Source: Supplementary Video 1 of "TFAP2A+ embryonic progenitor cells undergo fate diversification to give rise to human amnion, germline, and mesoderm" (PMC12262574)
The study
The authors plate single human pluripotent stem cells at low density on a thin Geltrex (basement membrane extract) coat in E8 medium, then about 3 hours later change to E8 containing 4% Geltrex. No cytokines are added beyond those in E8. They follow the culture for up to 3 days to study early embryonic cell types in a dish.

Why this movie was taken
It is part of the basic description of the culture. It is a single greyscale panel, apparently phase contrast, with no fluorescent marker shown. The line is not stated; the methods suggest the UCLA2 TFAP2A-TdTomato reporter line, but this is unsure. No inhibitor is mentioned. The methods give a 10x objective, merged z-stacks and 20 min intervals; the printed clock runs from 21:00 to 67:20 (hours:minutes), probably hours after overlay. Scale not known.

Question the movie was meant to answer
How do the shape, arrangement and movement of the cells change between about day 1 and day 3 under the overlay?

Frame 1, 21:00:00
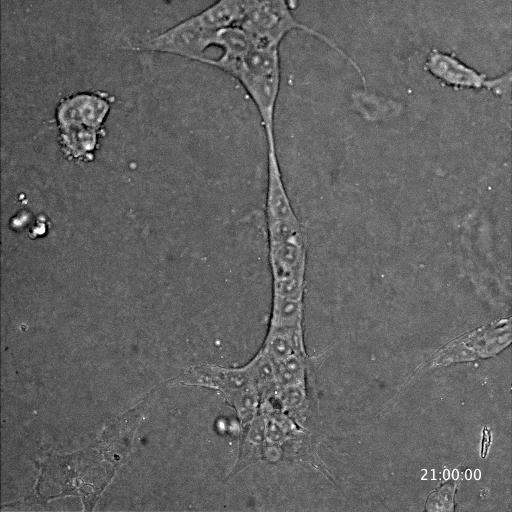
Human pluripotent stem cells are epiblast-like: E-cadherin junctions normally hold them in compact epithelial sheets, integrins anchor them to laminin-rich matrix, and FGF2 and TGFβ-family signals in E8 support pluripotency. Here dilute Geltrex adds matrix from above to cells already attached below. In other work, such overlays can polarise these cells around lumens, and matrix and tension can influence their fate. The experiment asks how adhesion, contractility, migration and growth reshape the population when no differentiation cytokine is added.

At 21 hours the cells are already connected in multicellular groups rather than spread evenly. Two groups are joined by a cord, roughly one or two cells wide, that thins to a nucleus-free bridge. Its smooth, inward-curving borders suggest actomyosin tension pulling between anchored ends, while tapered processes at the corners grip or explore the substrate. Large pale nuclei with prominent nucleoli fit active, proliferative cells. Nearby, very flat cells spread thinly, others are elongated, and a small compact cluster has a blebby edge, which could mean contractility or stress. Rounded, refractile bodies are probably dead cells. The curved, dark-rimmed space in the upper group could be a gap, vacuole or early lumen. Without markers, shape alone cannot assign identity.

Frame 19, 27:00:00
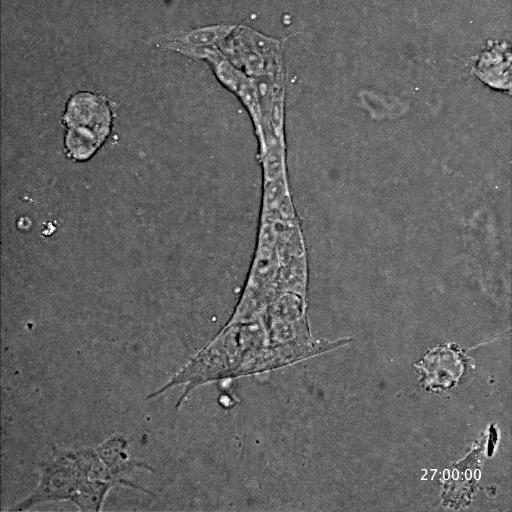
The two groups have merged into one cohesive, contractile strand. The upper group moved toward the lower one, the lower margin pulled back past the dead cells it had flanked, and the nucleus-free bridge widened and filled with cells. Junctions evidently held, so the likely cause is actomyosin shortening plus cells moving into the bridge; growth may add cells, but I cannot follow a division here.

The lower group's arm to the flat neighbouring cells was clear through about 23 hours and gone by 25, so adhesion there gave way. Its rounded lower edge then became a taut, shallow arc between two pointed corners, as expected when a contractile actin cable spans a few strong adhesions.

Outside the strand, the elongated cell on the right retracted its leading process, blebbed and rounded up, trailing a thin fibre; stress, weakened adhesion or mitotic entry are possible. The small cluster blebs less and is now smooth and two-lobed, arguing against imminent death. The curved space in the upper group did not persist recognisably, which weakens the lumen reading.

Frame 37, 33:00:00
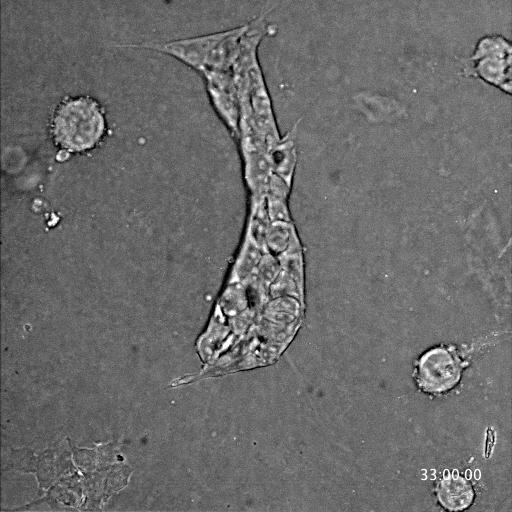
The strand thickens first and lets go afterwards, so tension was already reshaping it before its grip failed. Its width through the waist grew by about half between 27 and 31:20 and its lower margin crept upward while both lower corners still held. The strand's outlined area stayed almost constant, so its cells were probably rearranging and becoming taller under actomyosin tension rather than leaving. The corner facing the flat group then detached between 32:00 and 32:20, leaving a beaded, blunt edge, and the opposite one by 32:40, so the taut arc recoiled into a rounded end without the strand tearing. By 33 the first corner was already sending out a thin new foot, so its adhesion failed only briefly. Dark round spaces appeared in the lower part after the release and in the neck by 33; each could be a gap, vacuole or small lumen. One flank cell put out a pointed process, so some cells still explore outward.

The small cluster's lower lobe bulged, turned highly refractile by 30 hours and left as an out-of-focus body at 31:40, so it was probably shed as a detached or dying cell; my earlier reading against imminent death was too optimistic. The rounded cell on the right has stayed round for six hours, too long for ordinary mitosis, and the spread cell below it has rounded too. The flat group stays spread, so the populations differ in adhesion.

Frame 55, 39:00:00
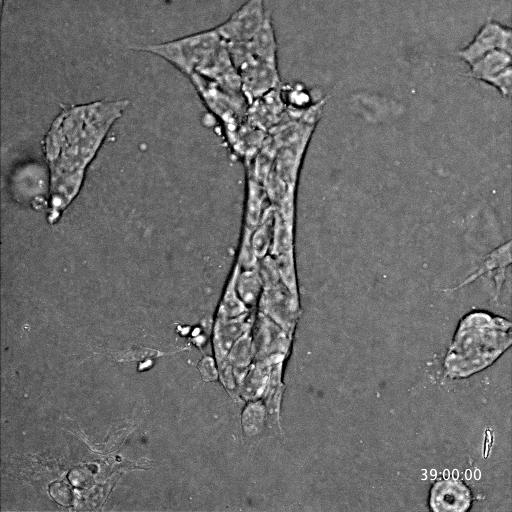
The strand has switched from recoiling to re-extending, so its earlier shortening was a reversible phase rather than steady compaction. The corner facing the flat group regrew into a pointed foot by 34:00 but was lost at 34:20, just as a burst of refractile bodies, probably dying cells being extruded, appeared there. From about 35 hours the lower end advanced elsewhere as pointed protrusions, the small flank process seen at 33 grew into a broad, anchored corner, and by 37 the strand covered about a third more substrate than at 33. The smooth, inward-curving edges between corners suggest that renewed traction is stretching a still-contractile, cohesive tissue. A dark axial cleft now runs through the lower part; it could be a furrow between cell rows or a narrow lumen.

Cohesion is loosening locally: rounded cells bulge from the lower end, and a thin cell lies just beyond it, though it may have come from the flat group, which reached toward the strand at 35–36 hours. More refractile bodies emerged higher up by 39.

The small cluster respread after 35 hours into a polarised wedge. The rounded cell on the right stayed round until 36, met a neighbour by 37 and formed a spreading pair or cluster, so its rounding was recoverable, not terminal.

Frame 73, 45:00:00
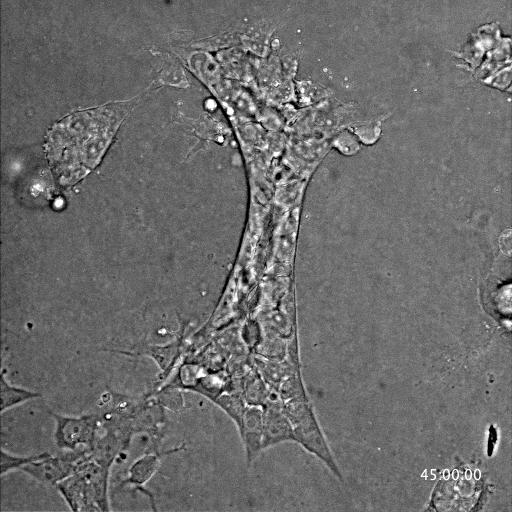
The strand is now anchoring at both ends, shifting from a compact cord towards a tense bridge between spreading sheets. From 40:20 its blunt lower end spread into a thin foot, whose pointed corners with taut arcs between them were in place by 41 and lengthened by 43–44. Meanwhile the flat group expanded and joined that foot by about 43, restoring the kind of link lost before 25. New integrin adhesions pulling against actomyosin would explain the smooth, concave flanks; perhaps matrix laid down or remodelled by cells helps.

Cells also disperse and divide at the upper end. One corner extended an elongated cell by 43, which rounded into a sphere at 44:40 and was two touching lobes at 45:00, probably a division. The pointed top margin drew back at 43:40 behind rounded cells that flattened by 44:20, leaving a thin, ragged edge. Branched processes around a flank body I called dying suggest some living cells there.

The axial cleft has broadened into dark spaces despite stretching, so it is a stable boundary between cell rows or a lumen, not a passing fold; polarity markers would be needed to decide.

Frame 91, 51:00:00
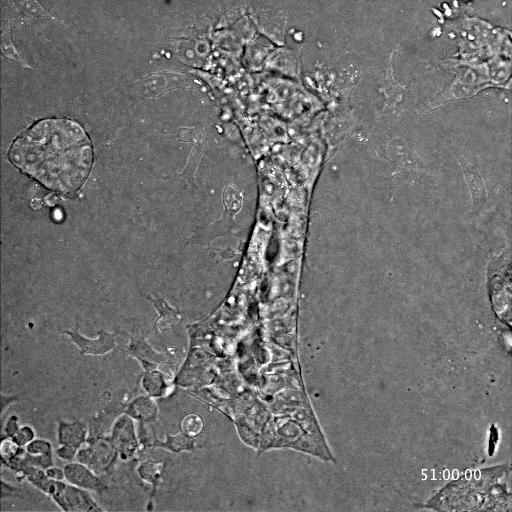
The population is separating into a cohesive, tensioned epithelium and loosely attached, migratory cells. In the strand, the axial cleft widened into one elongated compartment by 48 hours, then became a chain of dark spaces flanked by cell rows, some oriented crosswise. That strengthens the lumen reading: apical surfaces may be separating while fluid or contractility shapes the cavity, though folding remains possible without polarity markers. The flanks stay taut and the lower foot stays anchored as its middle arc fills in.

Thin, solitary cells now surround the upper end, and thin, branched cells lie along the lower flank near the link from about 46, resembling an epithelial-to-mesenchymal transition at both places. The two lobes at the upper corner respread as two thin cells by 45:20, which supports division. The small cluster's tail rounded at 46:40 into one cell and was two at 47, probably another division; flat cells then left its tip while the cluster itself compacted into a smooth dome.

The flat group has broken into rounded, individually outlined cells by 51, suggesting weaker spreading and adhesion, but a narrow link to the strand persists. More refractile bodies at the upper end suggest cell death or shedding.

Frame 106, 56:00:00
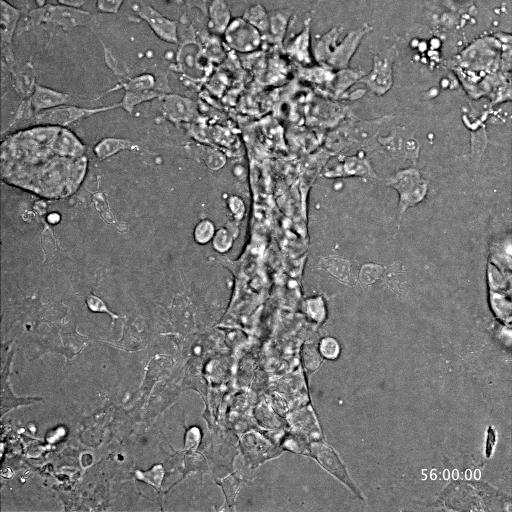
Loose cells now spread along the whole strand, some apparently leaving its margin and others arising by division. The branched cells by the lower flank fanned outward by 52:40, and small processes sprouted on the opposite flank by 52:00. The lower corner towards the flat group let go between 52:00 and 52:40, and the edge there became a smooth bulge. A rounded cell in that edge at 52:00 was outside it at 52:20 as two bright bodies, so it was extruded, divided or both. The foot's opposite point blunted at 52:00 but had re-extended by 53:00. By 56 the upper end has splayed into separate, pointed cells. Weakening junctions with front-rear polarity, an EMT-like change, would explain this. The flat group has mostly been replaced by very thin cells and debris, so migration and death both contribute.

The scattered cells divide often. Above the dome a sphere crossed by a faint band, probably a metaphase plate, at 52:00 was two spheres at 52:20; between 55:00 and 56:00 four more spheres, on both sides of the strand, each became a pair within one 20-minute step.

The axial spaces joined into a long slit flanked by cell rows until about 55, then became hard to trace in the neck, though a greyer space persists lower down; thickness may hide the rest. The smooth dome stays compact, so dispersal is not uniform.

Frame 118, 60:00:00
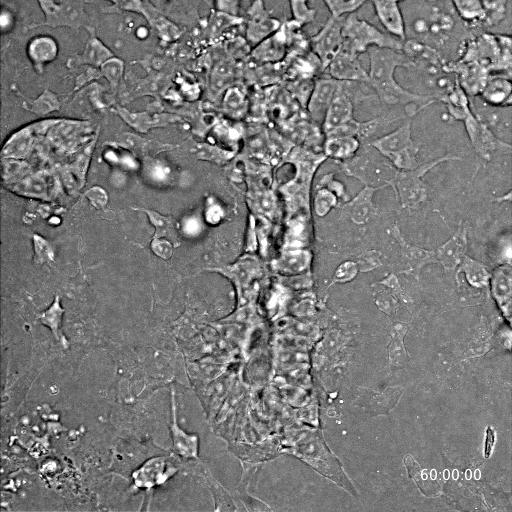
The strand and the scattered cells are now following different programmes: the strand's core organises around internal cavities while cells outside keep spreading as individuals. The neck's dark axial space is traceable again from 57–58 hours and the lower one never closed; by 60 they run from the neck into the lower part, where elongated cells line up crosswise on one side and fan outward on the other. This fits polarised epithelium around one or more lumens, though a deep fold remains possible. In other work, pluripotent cells given diluted basement membrane overlay plus BMP4 formed podocalyxin-marked lumens within one to two days (PMC10326346).

The round pair beside the strand gave way to thin, spread cells by 57:20, supporting mitosis; across the strand a sphere at 56:20 became a round pair at 56:40 and flat cells at 57:00. Division therefore adds to the mesenchymal-like population, alongside migration. From 58, bright bodies lie out of focus, one attached to an in-focus cell at 58:40: cells may be climbing into the overlay, or rounding up and detaching.

By 60 the smooth dome has sharpened into anchored-looking corners, so even this compact cluster is changing its adhesion.

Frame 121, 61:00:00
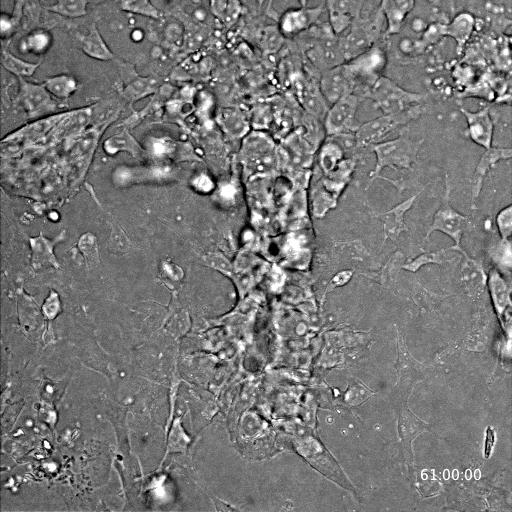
The strand is losing grip along its lower flank while its core holds together. The fan of cells there kept a smooth, taut margin through 60:40, but by 61:00 it had given way to a narrower body with ragged, spiky processes. So abrupt a change suggests that adhesions or the edge's actomyosin cable failed, with the spikes being retraction fibres or new protrusions. The long lower cavity and a neck cavity survive this reshaping, which argues against simple stretch folds and favours lumens.

The dome had already drawn out a corner toward the strand's upper end by 60:20 and kept lengthening it; contact there is unclear. Across the strand, a rounded, blebby cluster flattened along the neck, so cells are also re-adhering.

Two bright out-of-focus bodies turned angular at 60:20, rounded again and moved to the strand's edge. This favours living cells crawling within the overlay over detached, dying ones, though drift could contribute.

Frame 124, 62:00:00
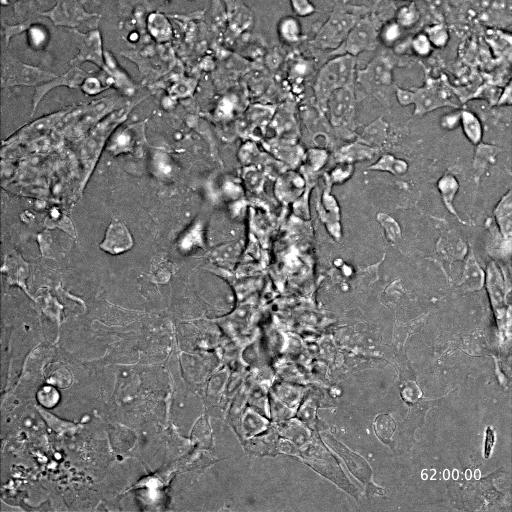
The scattered population gains and loses cells at once: some spread away from the neck, some divide and some die. The cluster that flattened along the neck sent out a process at 61:20, then opened into separate, pointed cells, one now a spindle beside the strand. Its flattening was therefore a step toward dispersal rather than stable re-adhesion. Within the neck, cells have become rounder and more individually outlined, suggesting weaker junctions or locally changed tension.

On the open substrate below the dome, a cell rounded into a large sphere at 61:20 and was two smaller spheres at 61:40, as expected for mitosis. By contrast, beside the arched flank a small cell rounded by 61:20, blebbed into vesicles by 61:40 and left a faint remnant, and across the strand a spindle cell turned refractile and broke into bright bodies. Both fit apoptosis, perhaps from poor matrix survival signalling, and show that rounding here need not mean division.

An out-of-focus body lengthened, then became angular with processes, strengthening the case for living cells moving in the overlay. The concave flank stays taut. The lower cavity is still open at 61:40 but narrower and partly obscured at 62, so cells may be bulging into it.

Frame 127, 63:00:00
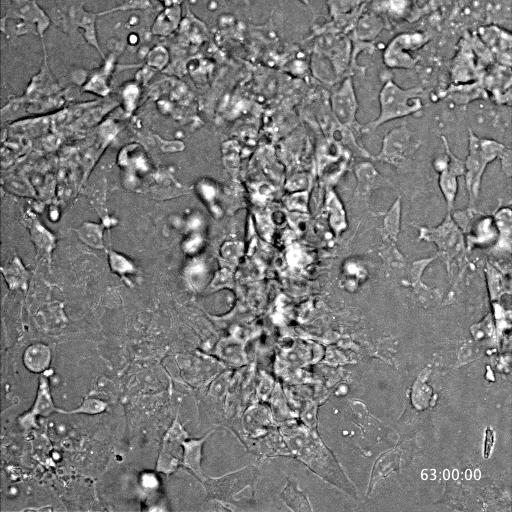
Division continues to supply loose cells, while the dome still holds together under edge tension. On the open substrate between the dome and the strand, a flat cell gave way to a round pair by 62:20, then two spread cells at 62:40 that moved apart and grew processes by 63. This fits mitosis followed by rapid re-adhesion, though 20 minutes is short for the whole rounding phase and a pair could have moved in.

The dome's lower edge is fainter at 63 but still runs straight from its drawn-out corner, so actomyosin tension between its adhesions has probably not been lost. Its cells are more individually outlined, which may mean local loosening or thinning, but it remains cohesive and an exception to the dispersal.

The strand's concave flank stayed open through 62:40, then became a small, ring-like pocket by 63, suggesting cells or processes closed across its mouth. The lower cavity persists, so my suggestion that cells might be filling it is weakened.

Out-of-focus bodies changed shape repeatedly and lined up along the strand, consistent with motile cells. Across the strand, a round cell became lobed by 63, so it may be dying.

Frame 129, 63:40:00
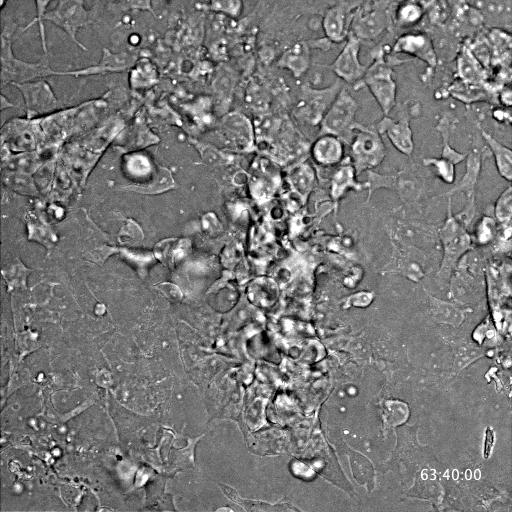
The loose cells keep switching between rounded and gripping states, and at least one floating above the plane may be settling back as an attached cell. Beside the strand, the spindle cell near the lined-up bodies bowed into a taut crescent by 63:20 and pulled into a three-cornered shape by 63:40, touching a cell now in focus where the bodies had been; a large body next to it is still out of focus. This fits living cells adhering and pulling on neighbours or overlay.

The upper flank opposite has opened into separate polygonal cells, so dispersal continues there; one cell is now smoothly round, a mitosis candidate. Another rounded just below the foot at 63:20 and was bright and two-lobed by 63:40, either dividing or blebbing.

The foot has narrowed as its broad corner thinned, suggesting weakening adhesion. The lower cavity and flank pocket both persist.

If I follow it correctly, the lobed cell I suspected of dying spread by 63:20, then partly rounded again with a thin skirt, so it was probably changing shape.

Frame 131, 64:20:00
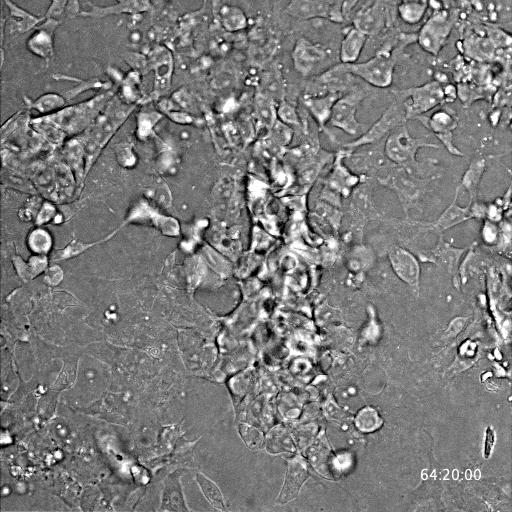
The strand is retightening rather than simply coming apart: its neck has lost most of its rounded, loose-looking cells and become angular, with a smooth, inward-curving edge. At the lower flank, the spiky fringe gave way to rounded cells by 64:00 and a taut margin running to the foot by 64:20. This fits renewed actomyosin tension between adhesions, with junctions still holding, so my reading of steadily weakening cohesion was too strong. The flank pocket reopened into a smooth arc by 64:00, making temporary cell bridging likelier than a sealed cavity. Dark internal spaces persist.

Beside the strand, cells formed a straight-edged chain, one trailing a long process toward the cells below the dome, probably under traction.

Near the dome, a bright round cell became two-lobed, then two bodies lay apart; division is plausible. The skirted cell rounded fully and could be entering mitosis. Below the foot, the two-lobed cell became one round body, favouring blebbing over division, though one daughter could be hidden.

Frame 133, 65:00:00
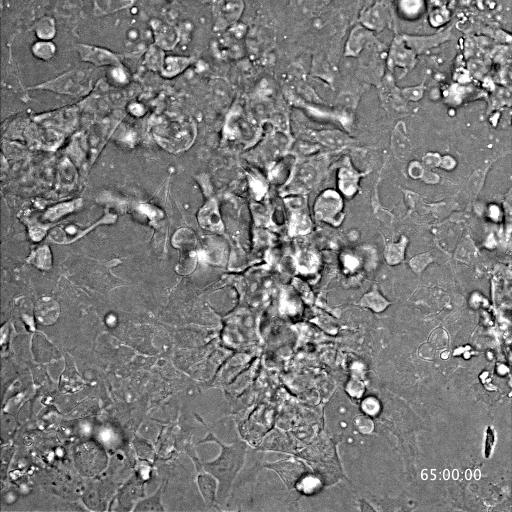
Division is replenishing the loose population while the strand's grip swings back toward spreading. Across the strand, a flat cell rounded completely by 64:40 and was replaced by two small, already spreading cells by 65:00. Beyond the dome, an angular cell rounded on the same schedule and became two equal, touching cells. Both sequences strongly support mitosis with fast re-adhesion. By the foot, the rounded skirted cell gave way to two smaller bodies, consistent with division, but their unequal appearance leaves this uncertain.

The lower flank's taut edge broke into radiating processes by 64:40, then into outward-pointing, comb-like cells, so the retightening I described was brief and local. The foot respread as a thin sheet with a taut side, and the dome flattened and lost its sharp margins.

The chain beside the strand separated by 64:40, leaving fine, retraction-like fibres, so its contacts probably failed under traction. In the neck, boxy cells now line both sides of a dark slit, supporting a lumen without proving it.

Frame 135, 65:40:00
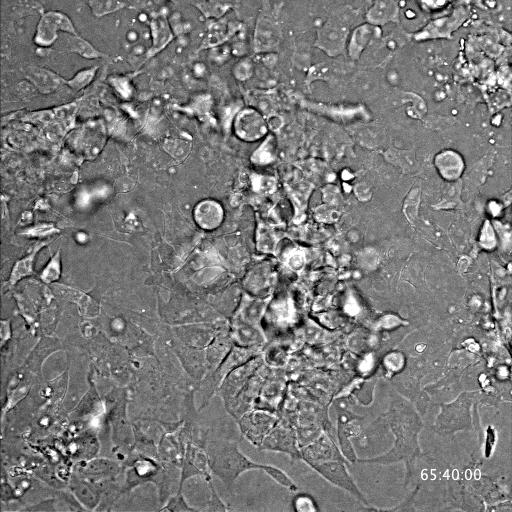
The loose cells are passing rapidly through rounding and respreading, while the strand renews its pull on the substrate through its foot. Beside the neck, a vacuole-bearing cell became part of a long, knobbly column by 65:20, then a smooth sphere stood there at 65:40, with fine fibres and flat cells around it. Mitotic entry is possible, but so is lost adhesion. Across the strand, a cluster of small round bodies gave way to one tailed cell, then a single sphere with a faint central band. These were probably retracted blebs rather than apoptotic fragments; the band could be a metaphase plate, but needs a DNA marker.

The equal pair beyond the dome gave way to spread, tailed cells, as expected for re-adhering daughters.

The foot drew out into a long point with taut sides, and broad, thin cells spread beside it, consistent with new adhesions bearing contractile load. The lower flank's comb became a smoother fan. The neck slit persists, so this traction has not closed it.

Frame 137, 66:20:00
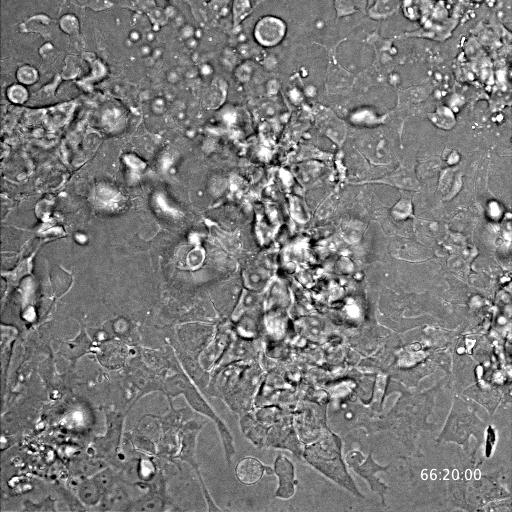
The loose cells are dividing and re-adhering within tens of minutes, while the strand's foot keeps its grip. Across the strand, the banded sphere gave way to two touching, angular cells by 66:00, then separate spreading cells by 66:20; this supports the metaphase reading. Above the dome, an oval cell was replaced by two equal spheres, probably daughters, though two neighbours could have rounded together.

The sphere beside the neck became indented and two-lobed by 66:00, then could not be followed, so division remains unproven.

Near the foot, a tailed flat cell detached into a lens, then a sphere stood there joined to a neighbour by a fine tether. Mitotic rounding or lost adhesion fits. Along the lower flank, a thin edge became a long spindle cell, suggesting front-rear polarity. The foot's point stays taut, but the broad cells beside it shrank back, so their new adhesions were short-lived. Rounded, dark-edged bodies crowd the strand's lower flank, perhaps blebbing or extruding; the neck slit is harder to trace.

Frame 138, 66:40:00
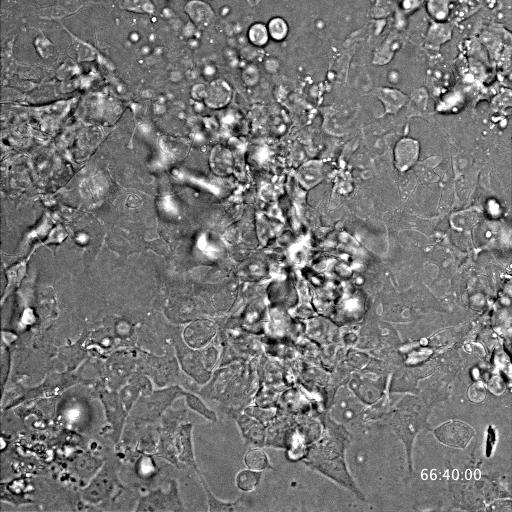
The loose cells are still dividing quickly, while the dome's edge comes back under tension. Above the strand's upper end, a large bright sphere gave way to two equal, touching spheres, which strongly supports cytokinesis. Near the foot, the tethered sphere was replaced by two smaller round cells in contact. This favours mitotic rounding over the lost adhesion I also offered, although its neighbour has disappeared too and could be one of the two. The equal spheres above the dome are gone, and thin, process-bearing cells lie there, as expected if daughters re-adhered.

The dome now ends in a sharp corner with a straight lower edge, probably actomyosin pulling between renewed adhesions, so its flattening was reversible. Along the lower flank, the long spindle shortened sharply, so its front-rear polarity was brief. The foot's point holds.

Out-of-focus cells lengthened and regrouped beside the neck, again fitting motility above the substrate. A rounded dark space has appeared just below the neck, possibly a reopened lumen, but a cell lying out of focus could look similar.

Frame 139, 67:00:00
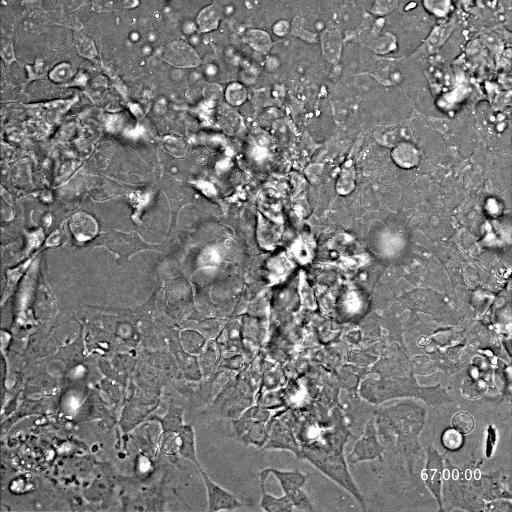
The loose cells are completing divisions and re-adhering, while the dome's edge tension fails again. Below the foot, the two touching spheres gave way to flattened, angular cells still joined around a small gap, as expected if daughters rebuild adhesions before separating. Above the strand, the equal spheres were replaced by at least one lens-shaped cell, again consistent with post-mitotic spreading. To the right of the foot, a flat polygonal cell gave way to a touching round pair, probably a division, although one is much brighter, so they may sit at different heights. Beyond the neck, the oval tethered cell rounded into a sphere, a mitosis candidate.

The dome lost its straight edge and sharp corner, and thin, curved lamellae now lie there, so that tension was brief. The foot's point holds, and a broad cell sheet has respread beside it.

Bright, boxy cells now meet at a branching dark cleft in the neck. The rounded space below shows internal texture, which favours a cell over the reopened lumen I suggested. Out-of-focus bodies again moved and changed shape.

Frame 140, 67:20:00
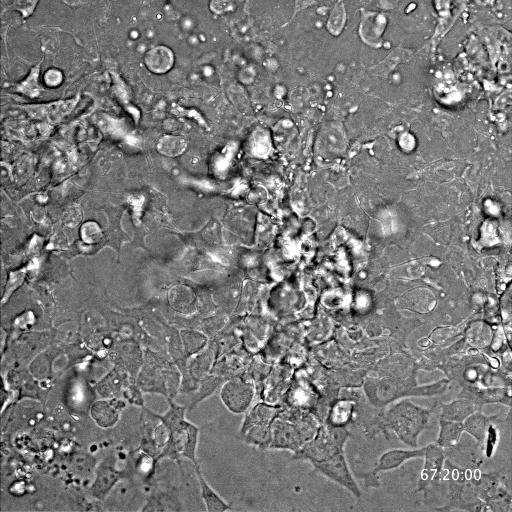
The loose cells continue to divide and re-adhere, while the strand's neck changes shape without pulling apart. Beside the foot, the touching round pair has given way to two flat, joined polygonal cells; this strengthens the division reading and suggests their brightness difference was temporary. Above the strand, an oval cell has been replaced by a large sphere, a new mitosis candidate. The sphere beyond the neck became a smaller, brighter one with processes nearby: it may be a daughter cell, or a shrinking, dying cell.

In the neck, the boxy cells became rounded lobes and the branching cleft is no longer traceable, probably through local contractility or blebbing, so it was not a stable lumen boundary. The rounded, textured body below persists.

The foot's point still holds, but rounded cells now bulge along its flank where the spiky fringe was. By nearly three days, a contractile multicellular core coexists with motile, dividing single cells; their identities need markers.

